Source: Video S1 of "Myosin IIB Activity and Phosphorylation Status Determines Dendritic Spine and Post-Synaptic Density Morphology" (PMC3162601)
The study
The authors use myosin II mutants, inhibitors and knockdown in cultured rat hippocampal and cortical neurons to test what myosin IIB does in dendritic spines (small protrusions on dendrites that receive excitatory synapses) and in the post-synaptic density.

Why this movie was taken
It tests acute, local inhibition of myosin II in a living cell. A cultured cortical neuron, 7 days in vitro, expresses the red fluorescent protein DsRed2, shown here in white, which fills the cell and shows its shape; it does not report myosin. A micropipette locally applies either DMSO (vehicle control) or blebbistatin (myosin II inhibitor, 100 µM) in equal volumes, at different times; the exact times and order are not stated in the text. Single-panel confocal time-lapse, stated as one image about every 6 s; the printed clock runs from 0 to 32 min. No scale bar is visible in the two frames seen. White arrowheads were added by the authors.

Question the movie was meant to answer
Does local application of blebbistatin, compared with DMSO, change the protrusions along the dendrites, and if so how, when and where?

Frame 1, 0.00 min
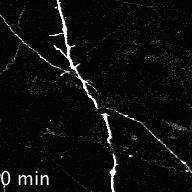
A young cortical neuron at 7 days in vitro is at the stage when dendrites carry mostly filopodia, the flexible, actin-rich protrusions that explore for axon partners, and few mature spines. The DsRed2 fill shows one thick dendrite bearing several protrusions, crossed by a thin, beaded process that is probably an axon. On one side of the dendrite, near the crossing, two long, slender protrusions extend with little or no bulbous head, and the tip of a probable third lies beside the incoming axon; shorter stubs sit on the other side. Beyond the crossing the shaft has fewer protrusions, but the small swelling there carries a short stub on each side. The dendrite's apparent interruption is probably a segment leaving the confocal plane, since both sides stay bright and unswollen.

In such protrusions, actin polymerising near the membrane is known to drive extension, while myosin IIB, a two-headed motor assembled into bipolar filaments, pulls on and cross-links actin, restraining growth and helping to shorten and compact the protrusion into a spine. Blebbistatin holds myosin II in a weakly actin-binding state, so it removes this tension within minutes. If contractility is restraining these protrusions, they should lengthen or wander under the drug but not under DMSO.

This single frame gives a starting shape only: motility cannot be judged yet, and nothing in it reveals which solution, if any, is being applied.

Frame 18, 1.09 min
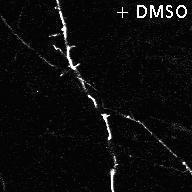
The protrusions hold their length over this baseline, which at the stated 6 s or so per image lasts nearly two minutes, so actin assembly at their tips is probably balanced by disassembly and rearward pull, with myosin II uninhibited. Both long filopodia keep their tips in nearly the same place, and the short stubs opposite persist. The lower long filopodium goes from nearly straight to kinked partway along without clearly lengthening. This is probably ordinary bending of a flexible actin bundle, though a shift in which part of it lies in focus could contribute.

The DMSO label appears only at the end of this interval, so nearly everything seen here is baseline behaviour; a response to the vehicle can be judged only from now on.

The fading axon and the thinner, broken-looking stretches of dendrite are probably focal drift rather than retraction or degeneration, because out-of-focus background fades too and neighbouring segments stay bright without beading. That supports the earlier reading of the dendrite's gap.

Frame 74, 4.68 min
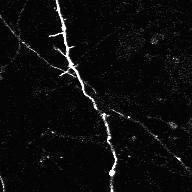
The dendrite's protrusions keep their length for about six minutes after the DMSO cue, at roughly 6 s per image, so the vehicle and the puff itself produce no obvious elongation or collapse here. The label marks the application only briefly, so how long the vehicle lingers is unknown. The upper long filopodium keeps its tip and base nearly fixed, as expected if actin assembly and retrograde pull remain balanced with myosin II active.

The kinked filopodium largely straightens within a minute or two, keeping a small bend near its tip, and does not lengthen, which supports passive bending of a flexible actin bundle. Its tip is fainter at the end, as is the short stub opposite near the axon crossing, and the small stubs at the swelling fade too; this could be slight retraction or tilting out of focus.

The neuron's processes are not static: one bead on the axon-like process glides a long way outward between about 1.2 and 3.8 min while its neighbours shift far less, probably a varicosity carrying cargo along microtubules.

The dendrite now reads as nearly continuous, strengthening the view that its gaps were focal. The same refocusing reveals the shaft of the third filopodium beside the axon, whose tip was already visible, so it is not new growth.

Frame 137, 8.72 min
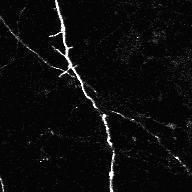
The filopodia remain at steady length almost thirteen minutes of recording after the DMSO cue, strengthening the case that neither the vehicle nor the puff releases them to grow. The upper long filopodium and the one beside the axon keep their tips in place. The once-kinked filopodium shows a sharp tip again from about 7.4 min, and the stub near the crossing is visible, so their earlier fading was probably tilt out of focus, not retraction. A tiny distal stub is no longer visible, and the two small stubs at the swelling beyond the crossing are now barely distinct; they may have retracted, but defocus is equally possible.

The neuron is not static. The bead nearest the dendrite on the axon-like process slides outward in a step lasting about 20 s near 5.7 min and then nearly stops, while the next bead stays put. This is probably a mobile varicosity carrying membrane or organelles along microtubules. The distal dendrite's bend also relaxes, and the bulb below it narrows late, perhaps through cytoplasm redistribution or a change of focus.

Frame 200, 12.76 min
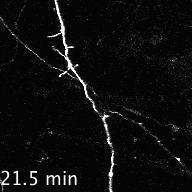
The dendrite keeps its protrusions through the end of this recording without collapse or runaway growth. The small stubs at the swelling beyond the axon crossing become visible again over one or two frames near 10.1 min and then persist. They were present on both sides at the start and faded as focus drifted, and the axon brightens at the same moment, so they are probably coming back into focus rather than newly pushed out, though some regrowth cannot be excluded. The stub near the other filopodia shows a brighter, blunter tip late on, while the upper filopodium keeps its length. With no blebbistatin label seen yet, this is vehicle or baseline behaviour, and it shows that small stubs can seem to come and go through focus alone.

Along the axon-like process, the nearest bead sits farther out while the outer beads shift less, supporting independent varicosity movement, though the process itself also moves.

The printed clock now reads 21.5 min. Two hundred images at about 6.4 s give exactly that, in keeping with the stated rate, so no missing stretch is implied: real time runs about 1.7 times faster than the labels, and the vehicle period has lasted almost 20 min.

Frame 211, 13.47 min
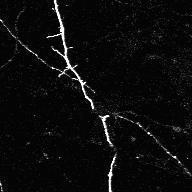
The filopodia hold their length over this short stretch, and I see no sign of released growth or collapse. The clock has reset from 21.5 to 0 min, so the changes across that jump cannot be timed: the distal bend returns, the axon-like process shifts and its beads jump outward, and a small stub is present where that process crosses the dendrite from the first image after the reset. The stub may have grown by local actin assembly during an unrecorded gap, or come into focus. Either way it precedes any blebbistatin label.

The reset starts a second recording rather than a replay, because the axon's beads lie in new places and this crossing stub was not there at the end of the first recording. Which solution comes next is not labelled, so this is best treated as a new baseline.

After the reset, the upper, lower and axon-adjacent filopodia keep their tips nearly fixed. The dendrite fades just before the swelling and at the distal bend, but its flanking segments stay bright and unswollen, which fits focal drift better than damage. The stubs look thinner too, so their narrowing is not secure evidence of remodelling.

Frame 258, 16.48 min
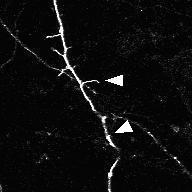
The dendrite extends a new long filopodium soon after the blebbistatin label, a response not seen after DMSO. It grows from the small stub at the axon crossing, which was already flickering in length before the cue: it is clearly longer by 14.49 min, carries a forked tip from about 14.6 to 15.9, and by about 15.4, some two and a half minutes of real time after the cue, is somewhat longer than the established upper filopodium. It then stops lengthening and slips back a little. The side tip fades by 15.97, leaving one shaft with a hooked end.

Losing myosin II tension probably lets ongoing actin polymerisation outrun retrograde pull. Another route is known in dendrites: myosin II pulling on the membrane recruits ArhGAP44, which limits actin assembly and filopodium initiation [PMC4381785], so inhibition could also lift that brake. The hook suggests a slender shaft with little bulk or stiffness. The plateau may mean that actin supply or membrane becomes limiting. The change is too large and progressive for focal drift, though one spontaneous filopodium could look similar.

The response is local: the upper filopodia barely change, perhaps because less drug reaches them or their actin is more stable. At the second arrowhead, beyond the swelling, no definite protrusion is visible yet. The dendrite's kink before the swelling straightens, perhaps through relaxation or refocusing.

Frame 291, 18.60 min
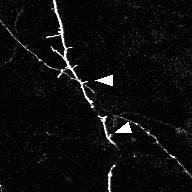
The new filopodium at the axon crossing now retracts, so its plateau was a turning point. The hook is lost by 17.19 min, much of the shortening is over by about 17.6, and the shaft then shortens on in small steps to a stub by 18.60. Meanwhile the dendrite pushes out a protrusion at the second arrowhead: a nub by 17.19 min, a distinct short projection by 17.89, still short at the end.

One shrinks while the other grows, so fading of the drug alone does not easily explain both, though its local concentration is unknown. Blebbistatin probably leaves protrusions extending and collapsing asynchronously. Retraction could come from tip actin disassembly, membrane tension or retrograde flow without myosin II, or from residual or recovering myosin.

The established filopodia change little. Some stubs look crisper, but the axon sharpens too, so focus may contribute; the dendrite's widened gaps, with intact flanks, also fit focal drift.

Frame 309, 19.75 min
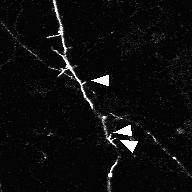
The dendrite pushes out another protrusion beyond the swelling, close to the one that emerged earlier, just after a second blebbistatin cue at 19.05 min. It is barely a nub at 19.37, a short projection by 19.56 and a slender side branch by 19.75, while its neighbour persists with little net change. Two protrusions arising so close together suggest a local patch where actin assembly now pushes out the membrane more easily, probably because myosin II tension is reduced there. Focus could contribute, since the distal dendrite sharpens while the swelling and axon fade, but the stepwise lengthening favours growth.

The second cue probably marks a repeat application, yet the stub at the axon crossing does not regrow; it shortens slightly further. The established filopodia also stay near their previous length. Inhibition therefore does not lengthen every protrusion together: each site's own actin supply or stability probably decides the response. The growth began too near the cue to assign it securely to this puff rather than to the earlier one.

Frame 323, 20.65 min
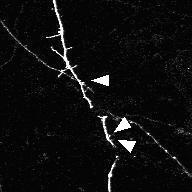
The dendrite takes back most of the slender branch it had just pushed out beyond the swelling, so this protrusion too was short-lived. The branch is already shorter by 19.88 min, faint by about 20.07, and barely distinguishable at the end. Its older neighbour also shrinks to a small nub. The dendrite beside them stays bright, so shortening is more likely than defocus, although such thin tips could tilt out of the plane. Probably, with myosin II inhibited, actin assembly can start a protrusion but not stabilise it. Retraction may then come from tip actin disassembly and membrane tension, or from myosin recovering as the drug dilutes.

At the axon crossing, the stub does not regrow. The faint strand beside it comes and goes with the axon's sharpness and lies along the axon's path, so it is probably axon rather than a new filopodium. The established filopodia keep their length, while the stubs opposite them mainly sharpen with focus. This again places the turnover in newly formed protrusions.

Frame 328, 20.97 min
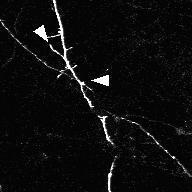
An established filopodium now starts to change, which weakens my view that turnover is confined to new protrusions. The once-kinked one beside the upper long filopodium bends again, and its tip reaches farther from the dendrite by up to about a fifth of its length, mostly over the last two frames. Actin assembly at its tip is probably gaining on rearward pull as myosin II tension falls. The gain is still small, though, and straightening or tilting into focus could account for part of it, so later frames must show whether it keeps growing. Its upper neighbour holds its length.

Beyond the swelling, the dendrite completes its withdrawal of the recent side branches, leaving at most a tiny nub and no regrowth.

At the axon crossing, the faint strand becomes brighter and joins the dendrite more clearly, without reaching farther out. It has lain in this place, with the same length, since the start of the movie and the axon sharpens nearby too, so this is probably the axon refocusing rather than a filopodium regrowing.

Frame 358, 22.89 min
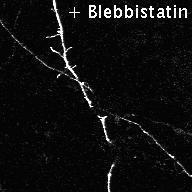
The established filopodium whose tip was edging outward now reaches a peak and pulls back, so its growth is reversible. It extends further by 21.29 min as a thin, faint tip, to about a third longer than before, loses most of that gain by 21.61, then shortens more slowly into a bent, blunter end by 22.89. This supports my revised view that established protrusions can respond too, although a thin tip entering and leaving focus may exaggerate the peak. Probably, with myosin II inhibited, actin assembly briefly outran rearward flow, then tip disassembly and membrane tension, or recovering myosin, drew the extension back.

Its upper neighbour keeps its length, so the behaviour remains specific to individual protrusions. The strand at the axon crossing varies in brightness and outline without steady growth, as expected of an axon segment near the edge of focus. Beyond the swelling, the dendrite sends out no new branch.

The filopodium beside the axon loses its visible shaft but keeps its tip, which fits defocus. A third blebbistatin cue appears only at the end, so none of this is a response to it.

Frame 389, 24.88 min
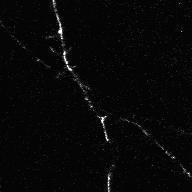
The third blebbistatin cue brings no new protrusion and no regrowth over the next three minutes or so of real time, so the dendrite does not respond promptly to every application. The upper filopodium and the stubs opposite hold their length, and the once-kinked filopodium keeps the bent, blunter shape left by its retraction. Beyond the swelling, no side branch returns. Myosin II may already be largely inhibited by earlier doses, or these sites may lack spare actin assembly to exploit lower tension; how much drug arrives is unknown.

The filopodium beside the axon shows its whole shaft again at 23.54 and 23.86 min, then only its tip, confirming defocus rather than retraction. The strand at the crossing stays the same length and lines up with the axon, which again favours axon.

By 24.88 min the dendrite looks fragmented, but the axon and protrusions dim abruptly with it and remain in place without swelling, so lost focus or signal is likelier than degeneration. Filopodial length cannot be judged there.

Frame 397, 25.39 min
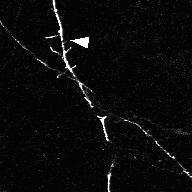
The dendrite comes through the dim spell structurally intact, with its protrusions essentially unchanged. By 25.07 min the shaft, filopodia and axon all brighten together, and each protrusion returns at its former place and length: the upper filopodium, the bent one beside it, and both stubs opposite. Recovery within about 20 s is far too fast for rebuilding, so the fragmented look was lost focus or signal, not degeneration.

The strand at the crossing now lines up with the incoming axon and continues faintly toward its outer stretch, which strengthens the axon reading. Its varying visibility need not reflect filopodial growth.

About four minutes of real time after the third blebbistatin cue, no released growth is visible. The authors' new arrowhead marks the shaft between the upper filopodium and the nearer opposite stub, where I see no definite protrusion yet. If one emerges there, it would show that the dendrite closer to the established filopodia can also start new protrusions, not only the crossing and the region beyond the swelling.

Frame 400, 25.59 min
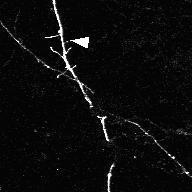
The dendrite now shows the start of a protrusion at the new arrowhead, between the upper filopodium and the nearer stub opposite, about four and a half minutes of real time after the third blebbistatin cue. It goes from barely a trace at 25.39 min to a faint projection by 25.46 and 25.52, then a thin strand with a brighter tip at 25.59. With myosin II inhibited, local actin assembly is probably pushing out membrane here. Its dimness suggests a shaft holding little cytoplasm, though the axon and the filopodium beside it also sharpen, so refocusing could contribute. If it keeps lengthening, growth becomes the better reading, and this stretch also responds, with a delay.

The established filopodia and stubs keep their length, so any response remains local. The incoming axon now runs almost continuously to the crossing and lines up with the strand there, further supporting its identity as axon.

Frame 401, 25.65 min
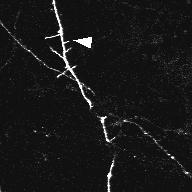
The dendrite's young protrusion at the arrowhead now shows as a continuous, brighter stub, although its tip reaches little or no farther. At 25.59 min it was a faint strand with a brighter tip; now its shaft joins the dendrite clearly. Cytoplasm carrying DsRed2 may be entering, or the actin core thickening, with myosin II inhibited. However, the whole image changes at this step, with the dark background lifting everywhere, so two stretches of recording are probably joined here. Part of the brightening may then come from the new settings or focus, and the growth reading rests mainly on the earlier stepwise onset.

Beyond the swelling, the dendrite shows a short side branch at the end of its visible segment, where nothing was distinct a frame earlier. It lies in the region that sent out and withdrew branches before, so this may be renewed protrusion. It appears exactly at the join, however, as the dendrite beyond it brightens, so an unrecorded interval or tilting into focus explains it at least as well.

The once-kinked filopodium straightens without lengthening across the same join, probably by passive bending, and the upper filopodium and opposite stubs keep their length. Any new protrusion thus remains site-specific.

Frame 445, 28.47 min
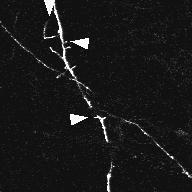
The upper long filopodium, stable throughout until now, resumes growth. From about 26.7 min its shaft first gains roughly a fifth in length and becomes wavy; from about 27.1 the new tip turns sharply and by 27.51 a thin segment runs back alongside the dendrite, reaching farther and fainter by 28.47. With myosin II inhibited, tip actin assembly is probably outrunning rearward pull. The sharp turn suggests a flexible or newly nucleated actin bundle, perhaps deflected by the substrate. The corner lies slightly beyond the old tip and stays sharp, so this is unlikely to be focus alone, and it overturns my suggestion that this filopodium's actin is too stable to respond. The delay, some seven minutes of real time after the third cue, leaves spontaneous growth possible.

At the swelling, the dendrite extends its inner side projection modestly, mostly in the last few frames. The young stub nearer the upper filopodium first reaches a little farther, holds, then shortens by about a third from about 27.7 min, so it is beginning to retract. The distal side branch fades by 27.06, so it was either transient or briefly in focus.

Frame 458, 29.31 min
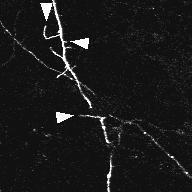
The dendrite drives out the side projection at the swelling into a long, slender filopodium, so last interval's modest extension was the start of real growth. It lengthens in nearly every frame, fastest between about 28.7 and 29.05 min and more slowly afterward, ending about three times its starting length with a thin, faint tip. With myosin II inhibited, actin polymerising at the tip probably outpaces rearward pull, while little cytoplasm has yet filled the newest part. Its tip moves steadily outward while its base stays attached, so refocusing cannot explain it; the nub opposite stays short, so growth is not shared even at one site.

The upper filopodium does the reverse: its faint outermost stretch disappears by about 29.05 min, while the remaining bent segment brightens and its corner rounds. It has probably retracted slightly and filled with cytoplasm, keeping much of its gain.

The once-kinked filopodium and upper stubs hold their length. The filopodium beside the axon regains its shaft by focus.

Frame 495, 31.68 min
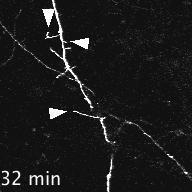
The dendrite's two longest-responding protrusions end in opposite states. The filopodium at the swelling lengthens quickly until about 29.7 min, slips back slightly, then holds at roughly twice the upper filopodium's original length. Its once-faint outer part is now bright, so cytoplasm has probably filled it, and tip actin assembly may again balance disassembly and rearward flow. The upper filopodium instead withdraws most of its bent extension, mainly by about 30.5 min, leaving a short hook; my earlier statement that it kept much of its gain no longer holds. The young stub opposite stays short.

The clock now reads 32 min, counted from the reset, which fits 300 images about 6.4 s apart, so intervals taken from the labels run about 40% too short.

Overall, this dendrite produced no secure new growth in almost 20 min after one DMSO cue, but repeated bouts of extension and retraction in the 30 min spanned by three blebbistatin cues, local and variably delayed. That fits myosin II restraining protrusions, probably by tensioning actin. One cell, with the drug following the vehicle and applied more often, cannot exclude spontaneous or time-dependent motility.

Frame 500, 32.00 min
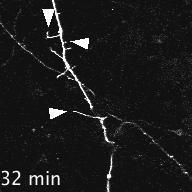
The dendrite ends in a quiet phase. The long filopodium at the swelling keeps its tip in place and stays bright along its whole length, so the gain it made after the blebbistatin applications is held to the end rather than lost like the earlier transient branches. Tip actin assembly is probably balanced by disassembly and rearward flow, though a few quiet frames cannot show that it has been stabilised for good.

The upper filopodium keeps its short hook without withdrawing further, and its kinked neighbour and the filopodium beside the axon hold their length. The young stub opposite is now only a small nub, but its change is no larger than the flicker between frames. The nub across the swelling looks marginally longer, which is equally uncertain.

Pauses like this suggest that reduced myosin II activity permits intermittent bouts of protrusion rather than continuous growth. Whether the drug is still acting here cannot be told.

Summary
In young dendrites, filopodia lengthen when actin assembly at the tip outpaces disassembly and rearward flow. Myosin II is known to pull on and cross-link that actin. The times here are movie labels. Two recordings are joined at about 12.8, and their printed clocks, 21.5 and 32 min, both give about 6.4 s per image, so real intervals are about 1.7 times longer than the labels suggest.

After the DMSO cue (1.09), the established filopodia kept their length for almost 20 real minutes; small stubs at the swelling faded and returned, mainly with focus. After blebbistatin, a filopodium grew at the axon crossing (by about 15.4) and shrank to a stub by 18.60. Short branches arose beyond the swelling and were withdrawn (17.19-20.97). The once-kinked filopodium lengthened by about a third, then pulled back (20.97-22.89). A stub emerged opposite the upper filopodium (25.46-25.65) and later shortened. That filopodium lengthened and grew a bent extension (27.51), later reduced to a hook. The swelling produced a long filopodium (28.5-29.7), which persisted to 32.00. Inhibition probably lets each site's actin drive intermittent protrusion.

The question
Partly. After blebbistatin, the dendrite repeatedly extended and retracted protrusions, whereas after DMSO it changed little. The first growth followed the first blebbistatin cue (13.92) within a few real minutes, from a stub already present before the cue. The strongest came at the swelling (28.5-29.7): its stub at 25.59 is a filopodium about six times longer at 32.00. Comparing 0.00 with 13.47 shows the established filopodia nearly unchanged. The effect was local and variably delayed, and several protrusions never responded; the third cue brought nothing for about four real minutes.

One cell, a fixed drug order, one DMSO cue against three of blebbistatin, a gap at the first join, a probable second join at 25.65 and focal drift leave spontaneous or time-dependent motility possible. Blebbistatin also inhibits other myosin II isoforms, so this does not isolate IIB.

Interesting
1. Protrusions retracted between and after blebbistatin applications (15.97-18.60, 19.88-20.97). Either retraction needs little myosin II, using tip disassembly and membrane tension, or inhibition was incomplete. Weak adhesion may add to it: in HeLa-JW cells, filopodia need myosin IIA to adhere at their tips [PMC6689027]. The retractions are fairly certain, their cause is not. Test: continuous perfusion with a soluble, non-phototoxic inhibitor such as para-aminoblebbistatin [PMC4886532], imaging actin and active myosin.

2. The swelling extended one side projection while the opposite one stayed short (28.47-32.00). The two probably receive similar drug, so local actin nucleators or adhesion may decide which grows; in dendrites, myosin II pulling also recruits ArhGAP44, which suppresses filopodium initiation [PMC4381785]. I am confident of the asymmetry, though one example could be chance. Test: image formins, Arp2/3, Ena/VASP and ArhGAP44 before and during growth, across many sites.

3. The upper filopodium lengthened slightly, then turned sharply sideways (27.1-27.5) and kept a hook at 32.00. Its tip may have become anchored, with a new actin bundle starting there, or the bundle may have buckled against an obstacle. I am fairly sure of the bend, unsure of the mechanism. Test: three-dimensional imaging of actin and adhesion markers, with neighbouring axons labelled.

